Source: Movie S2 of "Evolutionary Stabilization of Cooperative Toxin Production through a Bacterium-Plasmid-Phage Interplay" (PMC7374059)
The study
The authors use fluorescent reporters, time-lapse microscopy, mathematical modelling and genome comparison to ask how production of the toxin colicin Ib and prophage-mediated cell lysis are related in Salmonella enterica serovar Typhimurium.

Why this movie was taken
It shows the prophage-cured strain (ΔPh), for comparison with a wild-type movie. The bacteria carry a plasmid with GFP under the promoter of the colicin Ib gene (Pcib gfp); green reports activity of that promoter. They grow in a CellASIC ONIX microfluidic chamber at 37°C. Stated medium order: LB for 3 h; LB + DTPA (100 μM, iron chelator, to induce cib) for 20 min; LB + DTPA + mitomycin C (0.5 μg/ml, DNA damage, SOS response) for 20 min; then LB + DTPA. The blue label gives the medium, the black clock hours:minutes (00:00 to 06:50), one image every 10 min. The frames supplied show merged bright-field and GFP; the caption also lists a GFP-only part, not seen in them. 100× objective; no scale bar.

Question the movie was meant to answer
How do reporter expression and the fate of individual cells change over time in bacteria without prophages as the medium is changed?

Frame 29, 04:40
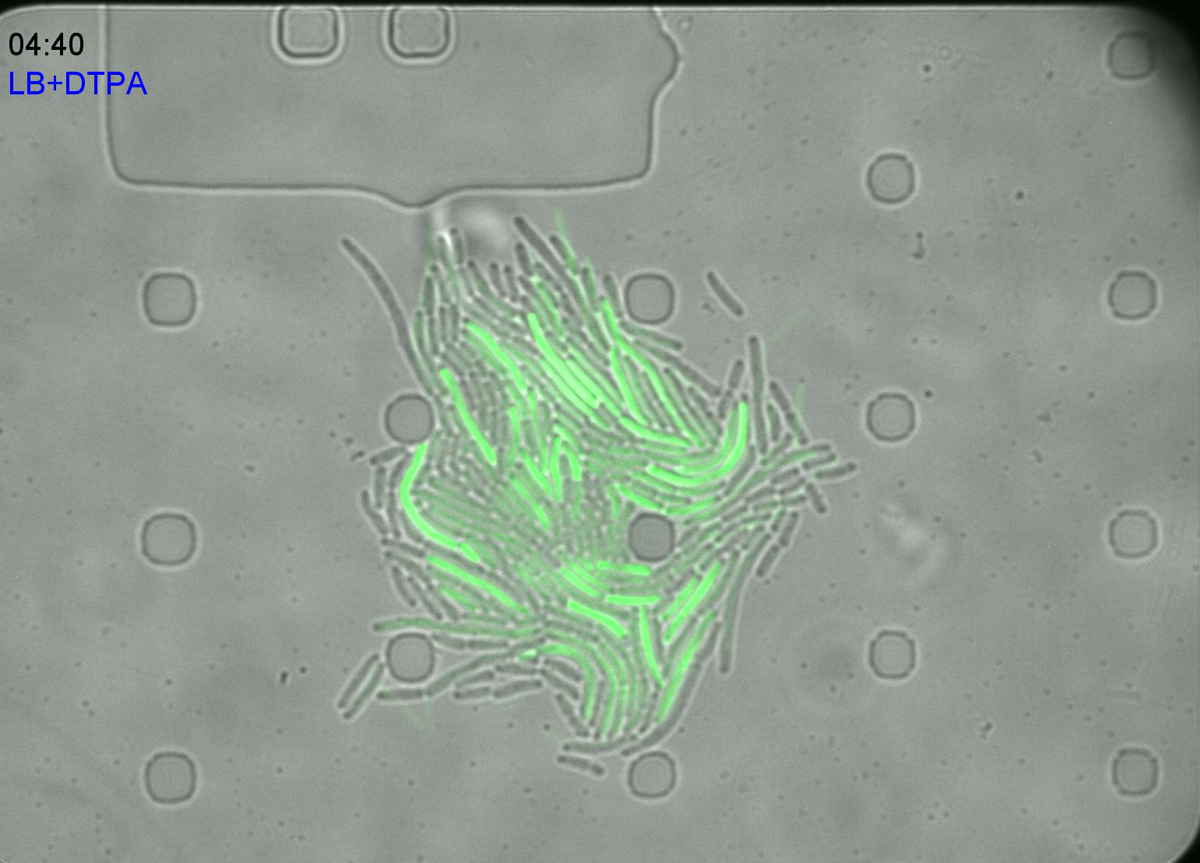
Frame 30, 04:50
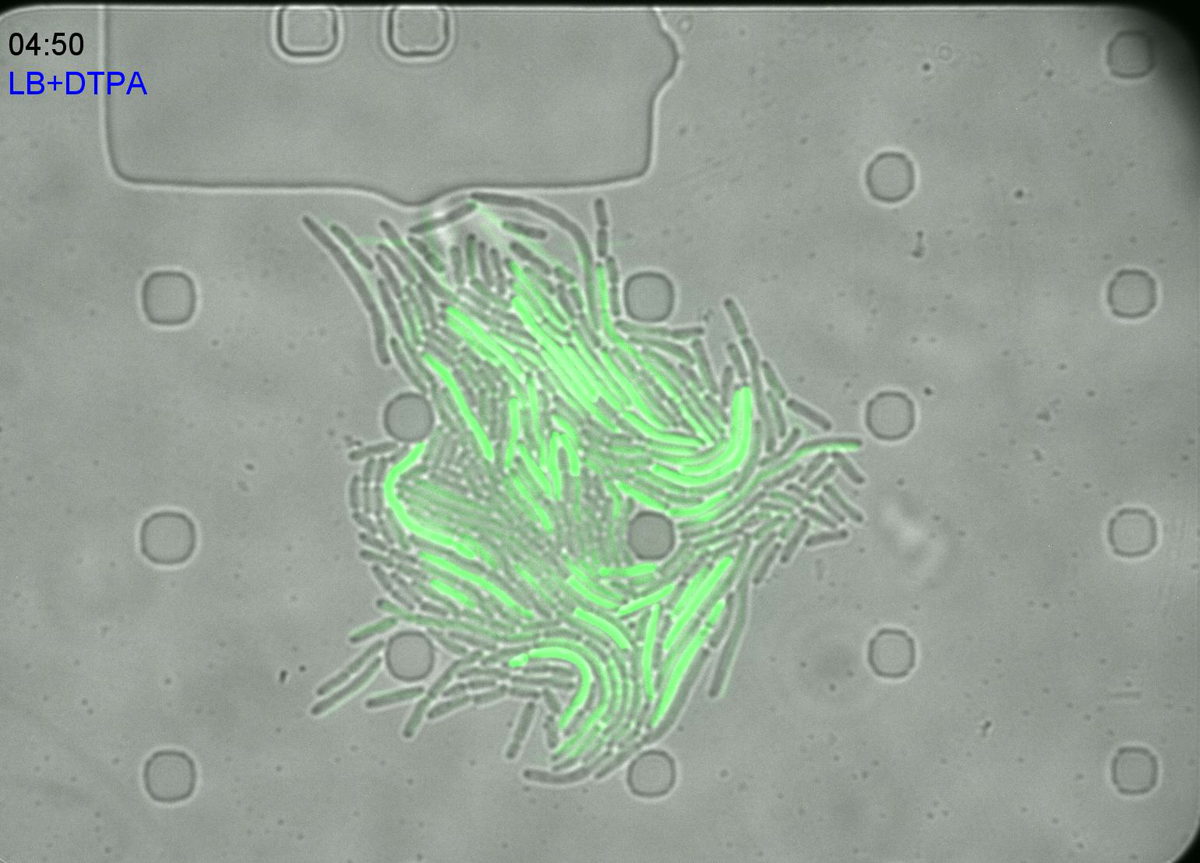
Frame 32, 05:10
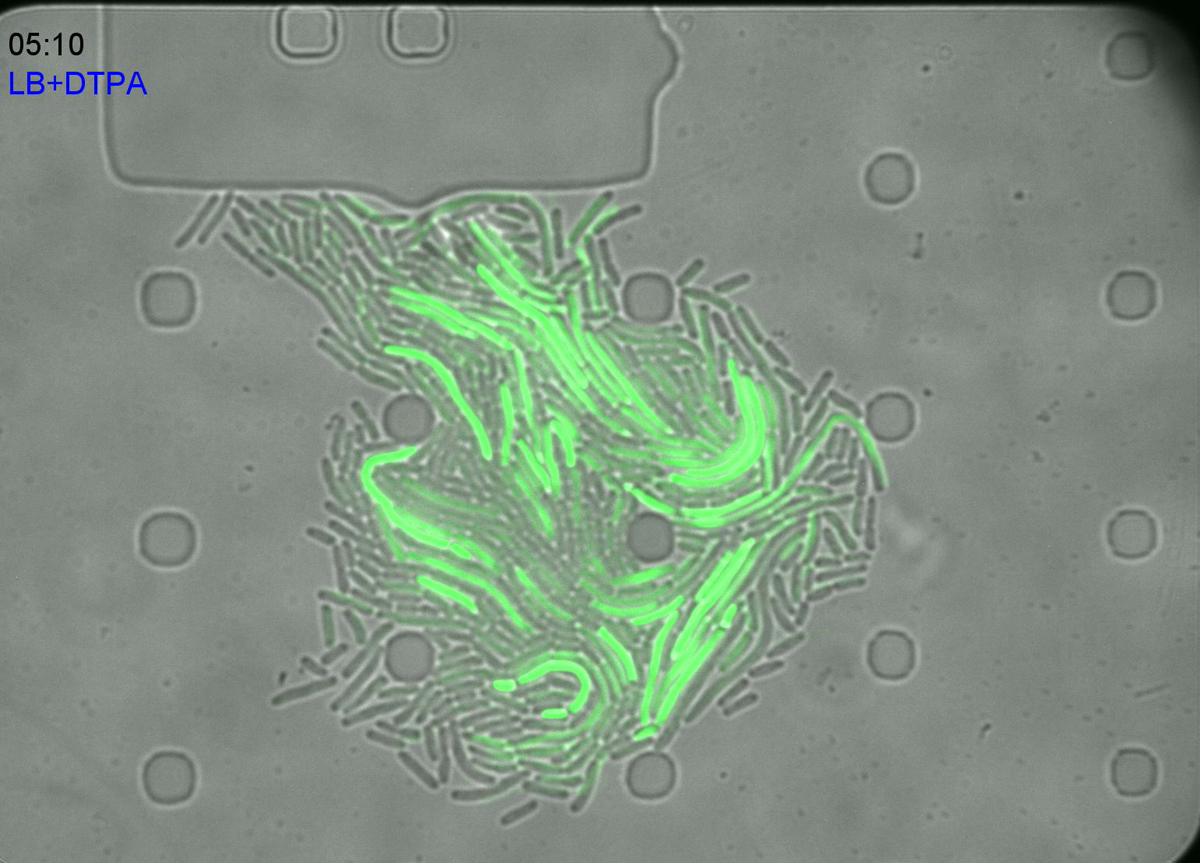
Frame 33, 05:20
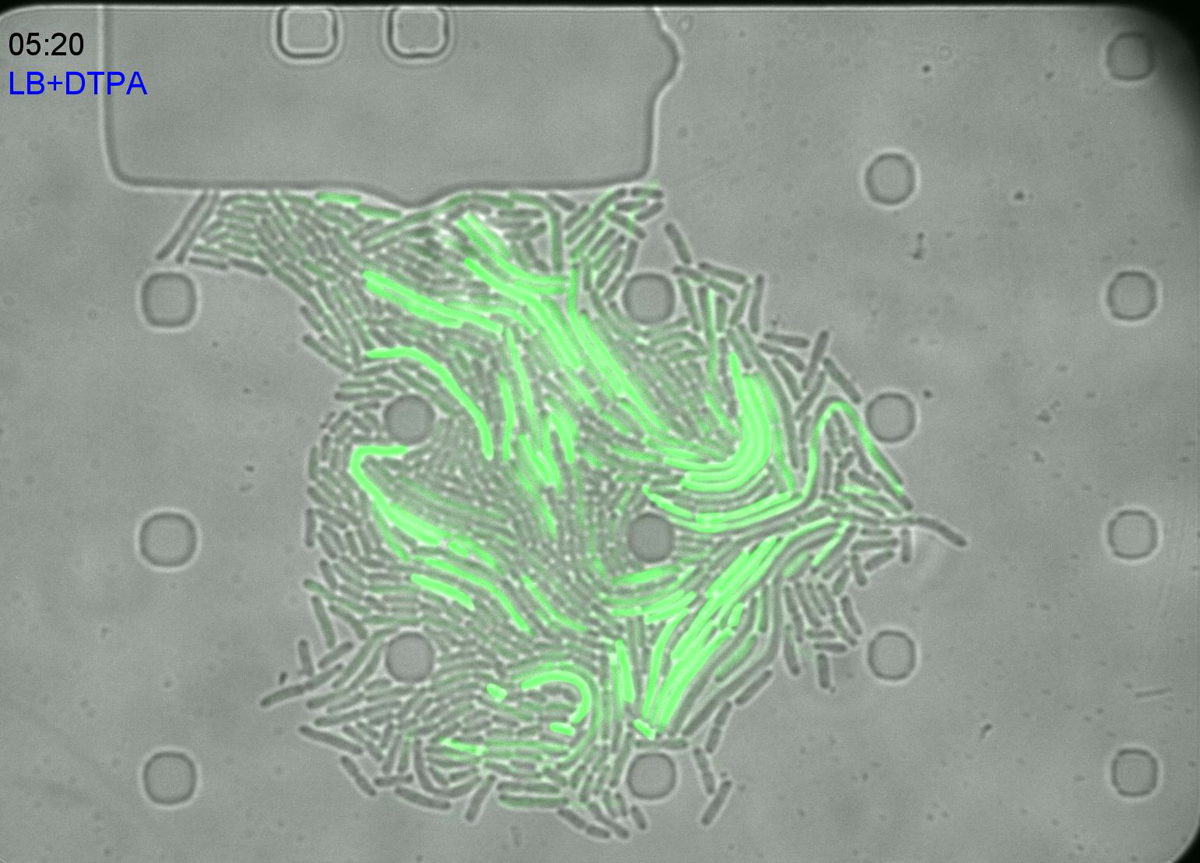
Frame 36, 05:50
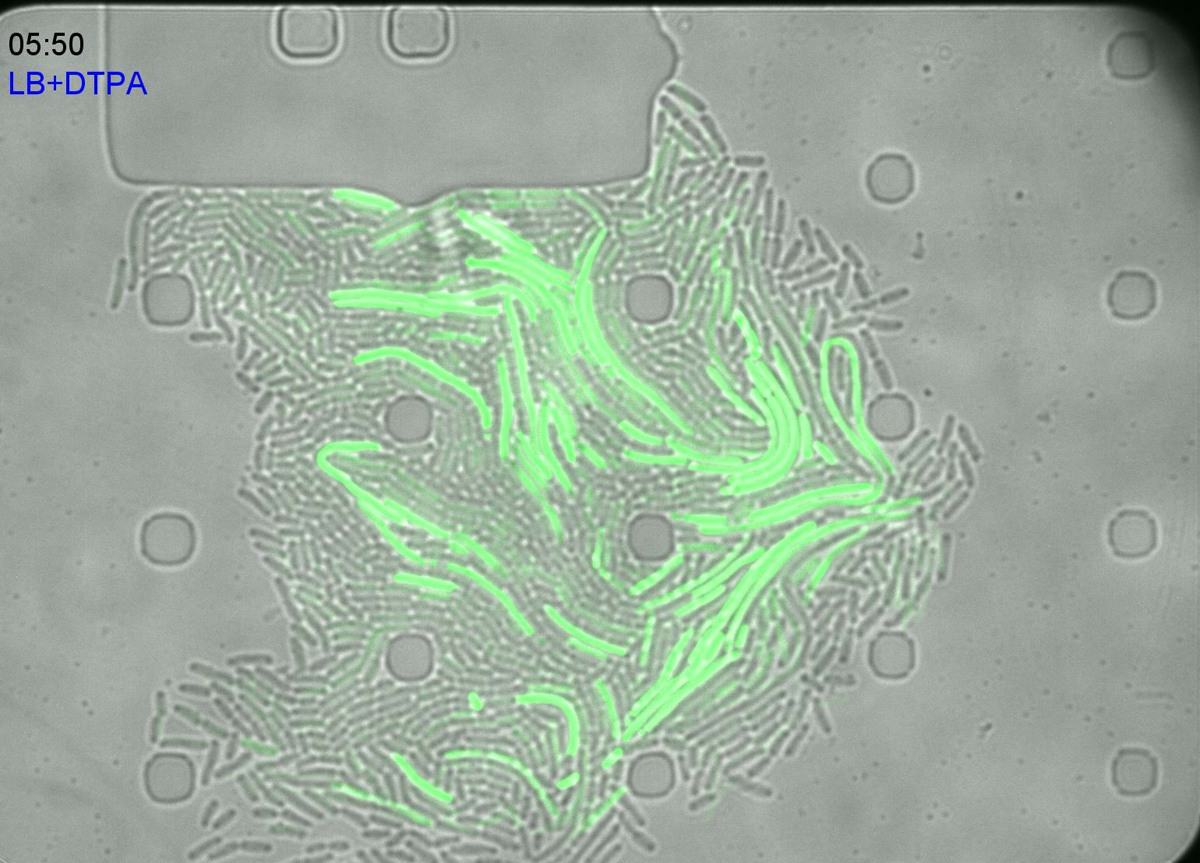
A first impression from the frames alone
Filaments shed very short, bright, non-growing end cells. Frames: short bright pieces separate from the hooked filament's ends between 04:50 and 05:20, and those followed do not lengthen while nearby rods multiply. Knowledge: replication arrest can yield filaments and DNA-less cells. Inference: these may be minicell-like, DNA-poor bodies that inherit concentrated GFP and perhaps colicin. They would be a toxin-loaded compartment without a chromosome, produced without lysis.

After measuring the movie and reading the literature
Stalled bacterial filament pinches off short bright cells
After DNA damage, one long glowing Salmonella filament cut off a short cell at each end, and both pieces and the filament itself then stayed about the same length while nearby bacteria multiplied; whether the pieces lack DNA cannot be told from the movie.

What cannot be tested comes first: there is no nucleoid, division or viability marker and no movie without mitomycin C, so the cause of shedding and the contents of the pieces are open.

What is seen is clear. A curved filament in the lower colony cuts off a short cell at each of its 2 ends. The left cell is distinct when first bright at 04:40 and frees itself over the next frames; the right end is continuous at 04:50 and bears a separate cell at 05:00. Bright-field gaps and independent turning argue against overlap. A third end cell appears at the right-hand bundle between 05:00 and 05:10. Two of the three could be followed and neither lengthened: about 20-21 px for an hour and 26-27 px for 50 min. The left piece then faded, making its measured length fall.

The main correction is that the parent was static too, from 05:30 to 06:10. Non-growth is therefore no evidence that the end cells lack a chromosome. The pieces are rods; the left is short, but the right matches the median of 15 nearby rods. Both are mostly saturated, as is the hook, so no extra GFP loading can be claimed.

Results against a wider rule must stand beside this. In the same movie 2 of 4 short bright tracks and the 1 mid-length track read as growing, although brightening inflates such rates, and some long bright cells lengthened for a while. In the wild-type and double-reporter movies, 0 of 11 and 0 of 15 short tracks grew at more than 0.5 doublings per hour. Static short cells thus do not depend on losing prophages, but their birth from filament ends was not resolved there.

One static short cell in Movie S3 rose from 62 to 253 in core GFP within an hour, near saturation, while the field's bright-pixel median hardly moved. That one cell was making or maturing GFP. A multicopy reporter plasmid would allow this with or without a chromosome.

My best account, at about 0.6, is end-biased division of an already arrested SOS filament, with daughters inheriting its GFP and arrest; all of this mechanism is inferred. DNA-poor end cells remain possible (about 0.25). A colicin-loaded compartment goes beyond the data, since green reports promoter activity.

The paper does not describe the event; Fig 2B only displays the colony. Related behaviour is in print (abstracts only). This is a modest example of a known kind.

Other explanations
1) Chromosome-free or DNA-poor end cells with reporter plasmid (first reader): about 0.25. For: left piece short, no growth, late fading. Against: right piece is of ordinary newborn length, both are rods, and the parent is static too, so non-growth is not evidence of missing DNA. The S3 GFP rise does not discriminate. Key test (nucleoid stain) cannot be run.
2) Dead or dying fragments: about 0.1. For: left piece dims in frames 40-42. Against: it stays bright for over an hour with an intact outline; dimming may be focus or bleaching.
3) Projection or unrelated neighbours: about 0.05. Against: right-end cut seen between consecutive frames with a bright-field gap, then independent turning. The left cell's birth is less certain, being distinct when first bright.
4) Toxin store: no support. Green is promoter activity, not colicin; no release is seen.

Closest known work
Nearest paper opened: PMC7374059 (the source). Same movie; reports absence of lysis and GFP retention. Left as new beside it: two static short cells cut from the ends of one static filament. No other paper was opened, so novelty against the wider literature is only lightly tested.
Abstracts only:
PMC6147132 (minicells as damage disposal, E. coli): chromosome-free minicells carry away damaged protein under antibiotic stress; differs in using a delta-minC mutant, spherical minicells, no colicin reporter.
PMC9839882: filamentation and asymmetric division under ciprofloxacin or cephalexin, in plasmid-free rather than plasmid-bearing cells; ours carry plasmids and had mitomycin C.
PMC5061873: FtsZ-deprived filaments resume division into normal-length cells; no DNA damage.
PMC9136515 and PMC8072944: heterogeneous SOS response in E. coli and Salmonella.
PMC4675545: single-cell Pcib reporters in Salmonella.
From memory, a lead only, not found by search: filaments budding short cells from their tips under ciprofloxacin (Bos et al. 2015) and asymmetric division of damage-induced filaments.

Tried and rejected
Non-growth as a mark of missing DNA: rejected, the parent hook is static too. Extra GFP concentration: not measurable, saturated. Spherical minicell shape: rejected, pieces are rods. A rule that all short bright cells are static: rejected for the main movie, 2 of 4 short tracks read as growing. Dark-rod lengths: only 1, 4 and 15 rods segmented in frames 29, 32 and 34, a rough guide. Third piece: tracking unstable. Late shrinkage of left piece: confounded by dimming. Frequency of shedding per filament: not measured. Tracker keeps only isolated bright cells and limits area change per step, so its tracks are a selected sample.

